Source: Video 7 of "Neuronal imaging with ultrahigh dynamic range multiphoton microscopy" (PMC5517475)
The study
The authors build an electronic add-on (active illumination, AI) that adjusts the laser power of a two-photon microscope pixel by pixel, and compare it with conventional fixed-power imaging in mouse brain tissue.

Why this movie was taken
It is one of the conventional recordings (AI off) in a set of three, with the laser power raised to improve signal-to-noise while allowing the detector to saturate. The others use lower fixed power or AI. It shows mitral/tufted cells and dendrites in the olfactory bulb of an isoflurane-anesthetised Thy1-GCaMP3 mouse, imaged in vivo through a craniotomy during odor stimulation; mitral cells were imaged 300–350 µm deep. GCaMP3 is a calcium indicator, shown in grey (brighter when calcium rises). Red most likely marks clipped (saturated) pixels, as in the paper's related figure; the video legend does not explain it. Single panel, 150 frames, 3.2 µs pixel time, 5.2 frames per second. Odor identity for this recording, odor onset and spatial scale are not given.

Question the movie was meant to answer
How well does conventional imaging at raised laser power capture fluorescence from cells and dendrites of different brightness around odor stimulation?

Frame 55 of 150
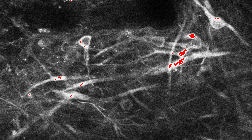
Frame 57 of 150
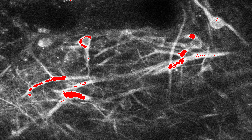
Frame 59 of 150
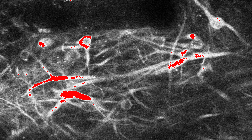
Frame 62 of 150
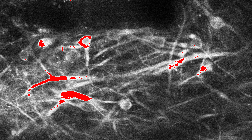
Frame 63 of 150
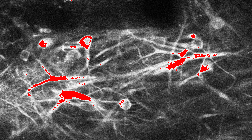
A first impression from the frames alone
The first cell to respond is brief and then appears to sit below its starting level. This cell lights up before any other and clips slightly at 55-56. It has faded by 62-64, while its neighbours stay active for many seconds. Its upper process, clipped in frame 1 and clear through frames 9-39, then becomes dim and diffuse through roughly frames 66-145. A short excitation followed by a long undershoot would be a distinct response type, with the earliest responder shut off by the inhibition that its own or its neighbours' output recruits. It matters because phasic and sustained responses coexist only a short distance apart. A lasting focus change on the right side could mimic the undershoot, though it does not easily explain the early onset.

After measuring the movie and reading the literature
Early brief odor cell; its dimming is uncertain
In three recordings of one patch of olfactory bulb, one cell answers the odor earlier and for less time than the other five clearly responding cell bodies measured; it then ends dimmer than before, but many of its neighbours also end below their starting level, and the bright branch that fades above it probably belongs to a different neuron.

What fails comes first. The lasting dip is not clearly special to this cell: by the last 20 frames, 11 of 18 control-soma values (six somata, three videos) are also below their own pre-odor level. Its dip exceeds an extrapolated pre-odor trend in 2 of 3 videos, not in video 6. And the upper process that the first reader used as the strongest sign of an undershoot is most probably not the cell's own.

What holds is the brief early response, for one cell in 3 of 3 recordings. It lasts 8, 10 and 8 frames in videos 7, 6 and 8, against 24-60 for four comparison somata and 18-27 for a fifth. Its half-rise is 2-12 frames ahead of those five. It is not the first structure: the bright process above it rises earlier in 3 of 3 videos, and one dendrite in video 7 crosses threshold a frame sooner.

At frames 54-56 the cell's own dendrite appears beside the bright process, and a line profile shows two peaks. The bright process peaks 6-7 frames before the soma in 3 of 3 videos and then drops sharply. Before odor, the soma's fast fluctuations match its right dendrite better than all 40 circular shifts in 3 of 3 videos, and match the bright process no better than shifts do in 3 of 3. I read this as a second neuron, active at rest, that loses activity at the odor; it is not traced to a soma.

The soma ends at 0.78, 0.90 and 0.88 of baseline over frames 80-140. Four flank subtractions all leave a dip in 3 of 3 videos, but the one on the bright-process side leaves a third to 60% of it. In-plane shift is at most 0.2 pixel in videos 7 and 6 but 0.75 in video 8, where puncta also dim. A small focus shift there is possible. I give 0.5 that the odor lowers this cell below its own trend.

No cause was tested. There is no drug, no no-odor trial and no measure of input, so inhibition from neighbours is inference; PMC8059884 links most such suppression to reduced glutamate.

The response type is not new. The source's Fig 5B plots a brief peak followed by a level below baseline in another field, and its text reports increases and decreases with diverse dynamics. PMC8059884 and PMC6597857 describe biphasic or suppressed responses. What remains is one example, and a caution that crossing neurites can lend one cell another's dimming.

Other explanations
1. Settling of an elevated starting baseline. FOR: soma falls 148 to 117 before odor in video 7; the fit covers the video 6 dip; 11 of 18 control values end below baseline; in Fig 5G the 'high' neuron's high-power trace also ends slightly below the dotted line. AGAINST: observed dip below the fit in videos 7 and 8. Explains all of the soma dip: 0.3; contributes: 0.8.
2. Haze from the suppressed branch and tuft. FOR: flank on that side dips most, and subtracting it leaves a third to 60% of the dip; 0.41-0.63 of the branch's change would be enough to make the whole dip. AGAINST: dip persists with west, south and north-east flanks in 3 of 3 videos; in video 8 the tuft barely falls (1.2). Explains all: 0.15; contributes: 0.6.
3. Focus change. FOR: video 8 drifts 0.75 pixel and its puncta dim to a median 0.87; soma sharpness differs between videos. AGAINST: shift at most 0.2 pixel in videos 7 and 6; puncta medians 0.96 and 1.00, with 11 of 15 right-side puncta above 1 in video 7; soma rim/inner ratio changes little (1.005 to 0.995, 1.059 to 1.003, 1.186 to 1.148). Puncta scatter widely (0.2-1.7) and some may be neurites, so a small axial shift is not excluded. Explains all: 0.1.
4. Bleaching. Controls ending low fit it; somata at (125,103) and (207,67) staying above baseline in 3 of 3 videos do not. Explains all: 0.05.
5. Clipping or display. Clipping is confined to a few peak pixels and the dip is also in the AI recording. Explains all: below 0.03.

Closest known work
Nearest: PMC5517475 (source, opened), Fig 5B ROIs 4 and 5: brief peak then below baseline in the same mouse line and setup. Differs: other field, other cells. Left as new: only this one cell and the neighbouring branch, not a response type.
PMC8059884 (opened, passages): excitation-suppression sequences in MT cells; biphasic glutamate in 26 of 748 (3.5%) glomerulus-odor pairs; MT suppression mostly with less glutamate. Differs: glutamate imaging, controlled inhalation.
PMC6597857 (opened, passages): inhalation-linked suppression in 8 of 93 mitral and 5 of 240 superficial tufted cell-odor pairs. Differs: single-inhalation timescale, other indicators.
PMC5890244 (opened, passages): diverse excitation and inhibition among sister MT cells, with early channels proposed to recruit inhibition. Differs: awake, one identified glomerulus.
PMC4219419 (opened, passages): mitral/tufted responses sorted by latency; no suppression passage found with my words.
PMC3610170 (opened, passages): simple MTC dynamics under anesthesia; no matching dip in what I read.

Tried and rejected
One ROI for 'soma and process': mixes two neurites. Linear extrapolation: 57 predicted, 90 seen in video 7. Speck at (199,15) as reference: its surround is the suppressed tuft, net 17 to 26. Claim from my first draft that most controls stay level: holds only for frames 80-140, where several are still in their response tail; replaced by the 11 of 18 count. Claim that drift is negligible: true for videos 7 and 6, not video 8. Checks stopped on errors; the missing video 8 fits, registration and puncta were run; the latency map was not. Video 5 traces for ROIs 4 and 5 were not recovered, as positions read off the figure are unreliable. Companion files carry no red overlay, so clipped pixels were not counted there.

